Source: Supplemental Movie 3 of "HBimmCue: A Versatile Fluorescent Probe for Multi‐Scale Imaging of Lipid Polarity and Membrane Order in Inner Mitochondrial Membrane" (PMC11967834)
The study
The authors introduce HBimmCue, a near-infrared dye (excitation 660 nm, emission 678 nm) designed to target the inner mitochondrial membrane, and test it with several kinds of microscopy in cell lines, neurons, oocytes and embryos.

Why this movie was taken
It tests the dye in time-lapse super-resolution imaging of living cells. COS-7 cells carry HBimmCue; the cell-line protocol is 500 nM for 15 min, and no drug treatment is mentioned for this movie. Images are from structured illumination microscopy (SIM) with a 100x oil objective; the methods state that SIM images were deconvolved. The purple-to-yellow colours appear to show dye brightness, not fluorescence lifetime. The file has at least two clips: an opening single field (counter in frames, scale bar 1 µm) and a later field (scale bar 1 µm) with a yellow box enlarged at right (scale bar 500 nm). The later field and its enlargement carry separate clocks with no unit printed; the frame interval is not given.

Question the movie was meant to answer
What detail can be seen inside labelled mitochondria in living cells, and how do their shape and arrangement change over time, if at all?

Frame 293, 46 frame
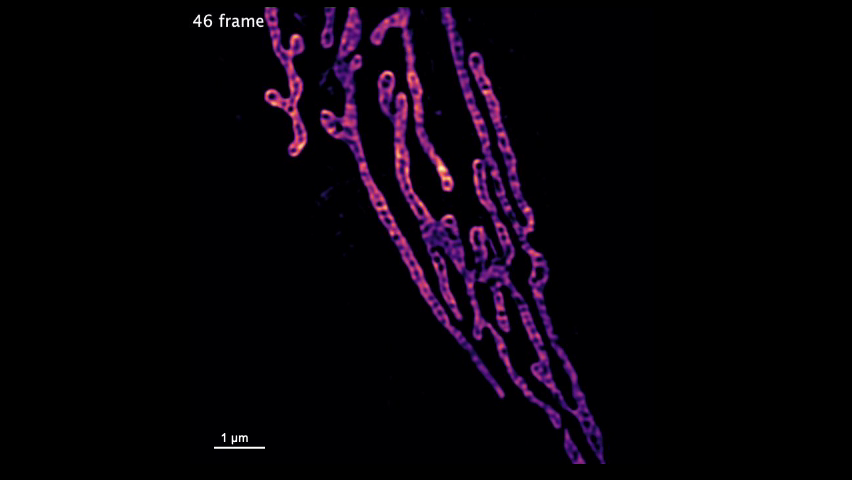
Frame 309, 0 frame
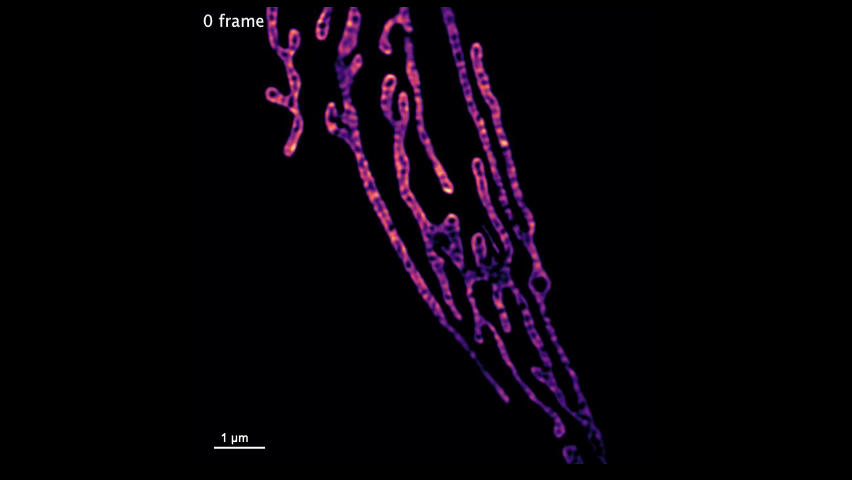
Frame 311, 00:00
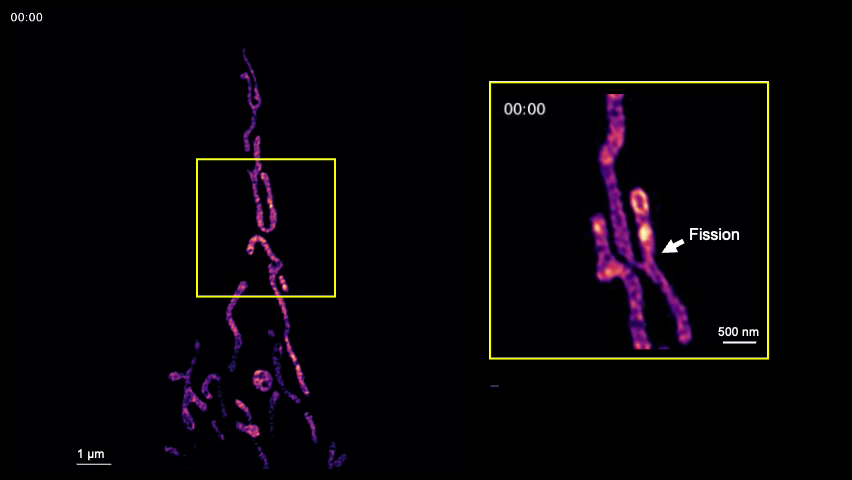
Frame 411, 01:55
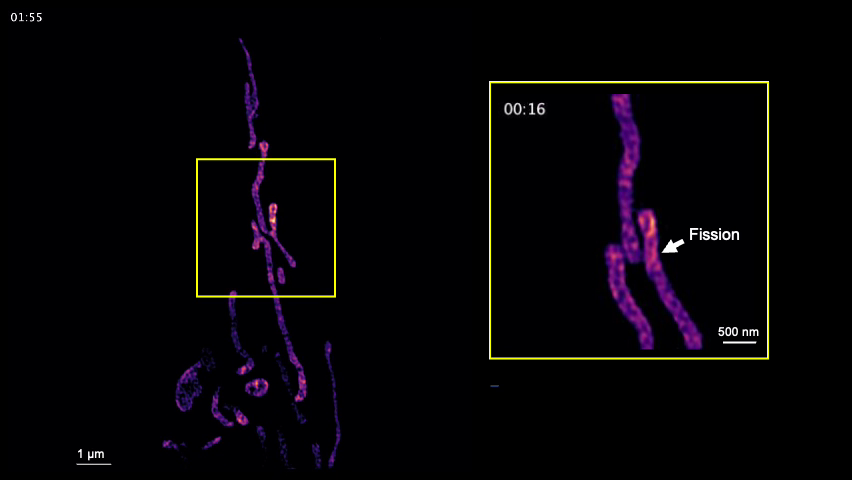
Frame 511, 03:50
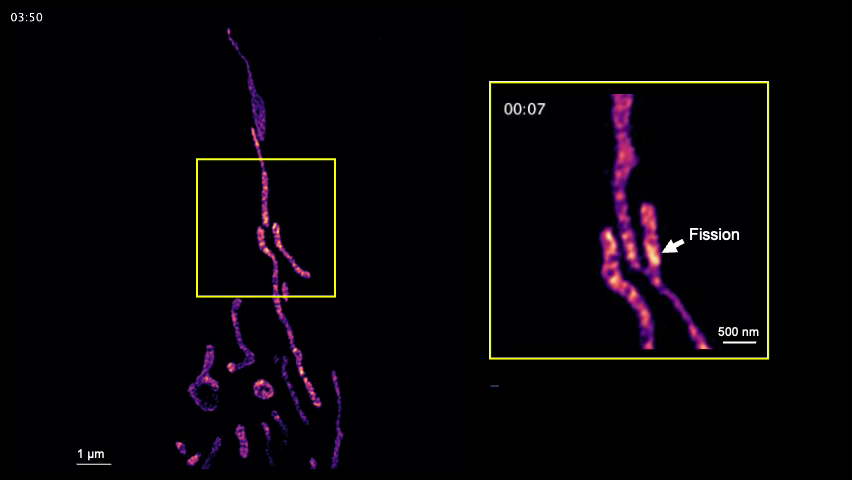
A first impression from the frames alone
Brightness differs between the future daughters before they separate. In most early enlargement frames (clear at 00:00, 00:05, 00:08, 00:12 and 00:16) the right-hand, arm-bearing strand carries more HBimmCue signal near its tip than the central strand, although a bridge still joins them. A lipophilic dye should spread along continuous inner membrane, so a lasting difference suggests denser cristae, a different lipid environment or a barrier at the thin neck (inference). In other work, division can produce unequal daughters, so an inner-membrane difference that precedes the cut would be worth testing. By 00:19-00:23 the difference is weaker.

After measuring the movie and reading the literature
Bright mitochondrial arm before division: uneven, not daughter-specific
In the one division shown, a short arm of the mitochondrion looks brighter than the other branch before the split, but the thin tail that leaves with it is dimmer and the contrast flips with every other image, so this is uneven brightness along a branched tube, partly from imaging, with its cause untested.

The cause of this brightness difference cannot be settled here: raw data, focal series, lifetime and bleaching are missing, and membrane conservation was not measured. What follows is one fission event.

The enlarged panel shows a central strand joined by a faint bridge to a right-hand piece made of an upper arm and a lower tail. The first reader saw the right side brighter before the cut and suggested a barrier or a lipid difference between future daughters.

The brightness is there. The arm exceeds the central shaft in 12 of 12 states before the cut, by 1.38±0.12 in mean level, at similar width and with little saturation. The states are repeat views of one object; the panel is a 26-image loop replaying main-field frames 427-537.

The daughter reading is not supported. The arm's own tail, which leaves with it, is dimmer than the central shaft (0.83 by mean, 0.48 per length), so the contrast inside that daughter, 1.67, is larger than the arm-to-shaft contrast. The difference does not end with the cut: 1.28 afterwards, above 1 in 8 of 8 states. Against this, arm and visible tail together still average about 1.2 times the shaft before the cut, so a small daughter difference is not excluded.

Imaging plays a clear part. The ratio alternates between about 1.45 and 1.19 on successive acquisitions, with 98% of 45 changes reversing, and whole-field contrast alternates as well. Whether this is focus or reconstruction is unknown; images two apart are not more alike than neighbours, which speaks against simple interleaved planes. At the tail stage the arm is brighter in both phases, 1.27 and 1.61, but in the earlier U-shaped tube one phase shows no difference, 1.03.

The main field gives a history: ratio 1.13 in the U-shaped tube, 1.28 at the stub stage, 1.43 while a thin tail is drawn out. Membrane held in a wide arm beside a stretched tail would fit, by inference. But the arm is already bright before the tail appears, the ratio does not follow arm position, and arm and tail do not change together from frame to frame. Thin tubes also look dimmer near the resolution limit. A general brightening of free ends was not found.

The paper names tubulation and fission for this movie. I found no daughter comparison in the passages read, and the picture of Fig. S9, the figure of this experiment, could not be opened. The authors report low sensitivity of the dye to potential. Tubulation with uneven content is already described (nearest, PMC7478960; also). The two other movies opened cannot test it. This is an ordinary single case.

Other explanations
1. Focus, reconstruction or display alone, about 30%. For: near-perfect alternation of the ratio with acquisition; deconvolved, colour-mapped data; a rough display-exponent test moves the ratio from 1.14 to 1.90; a steady tilt or height difference of the arm cannot be excluded. Against: before the cut the arm is brighter in both phases at the tail stage (1.27 and 1.61). In the U-tube stage one phase is 1.03, that is, no difference.
2. Barrier at the neck or daughter-specific lipid state (first reader), about 10%. For: difference present while the bridge is visible; daughter average about 1.2. Against: a larger difference lies inside one daughter; no sharpening after the cut; similar arm brightness at the stub stage. Exchange through the bridge was never tested.
3. Membrane-potential difference, about 5%. The paper states low sensitivity to potential and almost unchanged brightness in FCCP. I did not measure movie S2.
4. Free ends brighter in general. Clip 1 (34-38 ends in each of 3 frames) and clip 2 (7-14 ends in each of 5 frames): median end/shaft 0.85-1.05. Not supported, though the filter window can blur end effects and skeleton ends are not all true free ends.
5. Ordinary variation between neighbouring stretches: single end/shaft values run from 0.60 to 1.47, so 1.4 is high but inside the range. This merges with the best reading.

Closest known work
All opened by keyword passages, not in full.
PMC7478960, nearest: thin tubules extended from mitochondria, with a nucleoid pausing at the thick/thin junction. Same: a thin tube from a wide body, uneven content. Differs: nucleoids, not an inner-membrane dye beside a division site. Left as new: only a single dye example next to a fission site.
PMC10998583: a thin tail pulled out and cut, with unequal mtDNA or matrix content. Differs: here the cut is at the bridge to the central strand, not on the tail.
PMC6856616: cristae of one mitochondrion differ in potential. Differs: potential dyes, not fission.
PMC10783438: inner-membrane diffusion barriers in budding yeast, independent of fission.
PMC7382495 and PMC10746544: super-resolution inner-membrane dyes with fission; no daughter brightness comparison in the passages read.

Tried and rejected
Template matching of the enlargement first failed (r below 0.47, label text in the template); on a text-free crop it matched at 0.97-0.98. The first tail tracker lost most states; the tail was remeasured. Free-end brightness was tested and not found. Link of arm ratio to arm tip position was tested and not found. Gamma test used rough regions and gave no fall after the cut. Main-field tracking gave no ratio at frames 371-401 and failed after 545. Adjacent states resemble each other slightly more than states two apart (0.826 vs 0.809), so interleaved focal planes are not shown. Searches for fission position and potential found no matching open paper.

